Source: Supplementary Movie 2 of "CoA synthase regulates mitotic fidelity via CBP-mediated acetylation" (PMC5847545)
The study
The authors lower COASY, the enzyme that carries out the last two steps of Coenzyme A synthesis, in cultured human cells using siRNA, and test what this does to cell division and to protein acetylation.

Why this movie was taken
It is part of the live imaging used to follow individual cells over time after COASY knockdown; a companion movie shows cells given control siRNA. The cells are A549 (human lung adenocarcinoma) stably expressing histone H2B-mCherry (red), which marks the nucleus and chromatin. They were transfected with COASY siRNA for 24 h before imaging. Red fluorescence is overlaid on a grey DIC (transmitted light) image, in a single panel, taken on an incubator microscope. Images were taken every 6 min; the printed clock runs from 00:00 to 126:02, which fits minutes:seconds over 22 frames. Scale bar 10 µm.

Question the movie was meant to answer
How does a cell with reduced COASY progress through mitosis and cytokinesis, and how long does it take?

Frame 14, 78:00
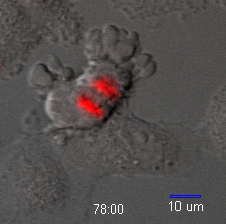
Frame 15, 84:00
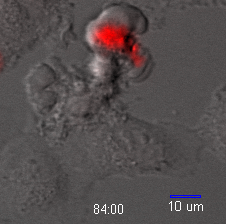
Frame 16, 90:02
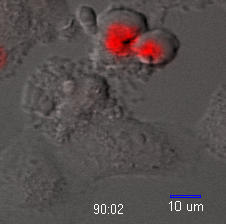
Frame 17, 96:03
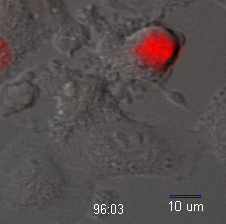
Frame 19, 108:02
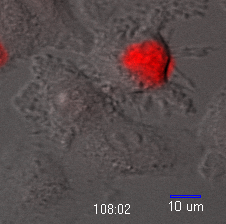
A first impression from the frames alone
The chromatin axis appears to turn by about 90 degrees and a second cleft forms between the masses, then opens. Seen: the line joining the sets at 78:00 is roughly perpendicular to the line joining the two H2B masses at 90:02, and a sharp cleft lies between those masses before disappearing by 96:03. Inference: the displaced midzone may have induced a second furrow at a sensible position. The defect would then be in stabilising furrows, not only in placing them. A bleb neck squeezed around pushed-in chromatin could look the same.

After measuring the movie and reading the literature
Chromosomes squeezed into a bleb, then pulled back
In one COASY-depleted cell that failed to divide, part of the chromosome mass appears to slip through a neck into a large membrane bulge and rejoin the rest within minutes, which can look like a turned division axis with a second furrow.

The tests that would settle this finding, a ring or midzone marker and tracking of each sister chromosome set, cannot be run on this movie. What follows rests on one cell and one event.

A COASY-depleted cell reaches anaphase, blebs heavily, and ends with all its visible chromatin in one body. The first reader saw the chromatin axis turn and a second cleft form and open. The geometry is partly right. The line between H2B masses is at 50° at 78:00 and 159° at 90:02, an acute change of about 71° rather than 90°, and not drift. At 90:02 there are two rounded lobes with a sharp notch; by 96:03 there is one outline and one H2B peak.

To say that the axis turned, the same two objects must be present at both times. The frame between does not show that. H2B is shared 54:46 at 78:00. At 84:00 it is about 84:16: a compact mass plus a thin tail running into a lobe with several weak edges. The tail is present and continuous in the H2B-only panel of Fig. 1d, and the asymmetry holds without thresholds (16%). At 90:02 that lobe is round and holds 29-41%, depending on method. The chromatin stays joined: dip 0.44, against at least 0.96 between control daughters.

The best explanation, at about 70%, is that a large bleb took up part of the clumped chromatin through its neck and then retracted. That is inferred. Three measurements go against it: near-equal parts at 90:02, a separation that grows from 7.9 to 9.3 µm, and total H2B that rises 57% from 78:00 to 90:02, so focus or height may have hidden a sister set at 84:00. A sliding original ring (14%), a true second furrow (8%) and overlap in depth (8%) remain possible. The claim that COASY loss affects furrow stabilisation more than placement is not supported by this event.

The one control cell keeps a 45-48° axis from 30 to 42 min and one furrow. No other knockdown movie exists.

The paper reports cytokinesis failure in about 60% of knockdown cells, and shows this cell in Fig. 1d without the 78 and 90 min frames. The nearest paper opened, PMC4444126, describes violent anaphase blebbing, disordered chromosomes and coalescence to one binucleate cell under electric fields; anillin mutants and CLIC knockouts give related failures. What is left as new is one example after COASY knockdown. Imaging H2B with anillin or MKLP1 every 30 s would decide.

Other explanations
(1) A real second furrow set by a displaced midzone, about 8%, inferred. For: rounded lobes, sharp notch, 60:40 masses, growing separation at 90:02. Against: a thin tail, not a second comparable mass, at 84:00; chromatin fills the neck; gone in 6 min. No marker.
(2) The original ring slid or oscillated, the 90:02 neck being that contraction passing over the chromatin, about 14%, inferred. For: anillin loss causes lateral oscillation and regression, and anillin was among the hyperacetylated proteins here. Against: the necks at 84:00 and 90:02 are at different sites; 6-min sampling cannot link them.
(3) Projection or overlap of lobes in depth, about 8%. For: H2B totals change strongly, one focal plane shown. Against: DIC notch and H2B waist coincide.
(4) Drift: rejected, neighbour moves at most 0.9 µm.

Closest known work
Nearest: PMC4444126 (opened, passages). HeLa under Tumor Treating Fields bleb violently at anaphase, chromosomes become disordered, furrows regress and cells coalesce to one binucleate cell; the authors propose ectopic furrows. Same: timing, blebbing, disordered chromosomes, coalescence. Differs: perturbation, cell line; a chromatin-filled bleb is not described in the passages read.
PMC5230765 (opened, passages): anillin S635A gives transient oscillating furrows and binucleate cells. Same: furrow failure. Differs: marked ring, known cause.
PMC3325936 and PMC7575755 (opened, passages): anillin loss, ring oscillation, regression; blebbing in the latter.
PMC6933522 (opened, passages): CLIC4/1 knockout, polar blebs and furrow regression. PMC8065111 (opened, passages): blebs and pressure imbalance in furrow instability. PMC5438690 (opened, passages): unstabilised furrow, chromatin in the segregation plane, binucleate cell.
Left as new: one cell in which this follows COASY knockdown, with chromatin passing into and out of a lobe.

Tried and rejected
Stage drift: rejected. Threshold choice: axes unchanged. Threshold-free shares: the 84:00 asymmetry holds, and the 90:02 minor share falls from 40% to 32%. Overlay artefact as the source of the 84:00 tail: rejected, it is in the H2B-only panel of Fig. 1d. Repeated frames among 13-18: none, differences 8-10 grey levels. Saturation: some pixels at 250 or more in the red channel, 64 at 78:00, 44 at 84:00, 22 at 90:02, few but the display is not raw data. Tracking sister sets across 78:00-84:00: not possible. Dark slit in the left mass at 90:02 as a cut in the chromatin: rejected, it lies along a DIC edge. Final two-lobed nucleus (67:33, axis 152°) as proof that the 90:02 masses persisted: rejected, frames 17-18 show one peak. Literature searches for chromatin entering anaphase blebs: no direct match; closed papers not readable.

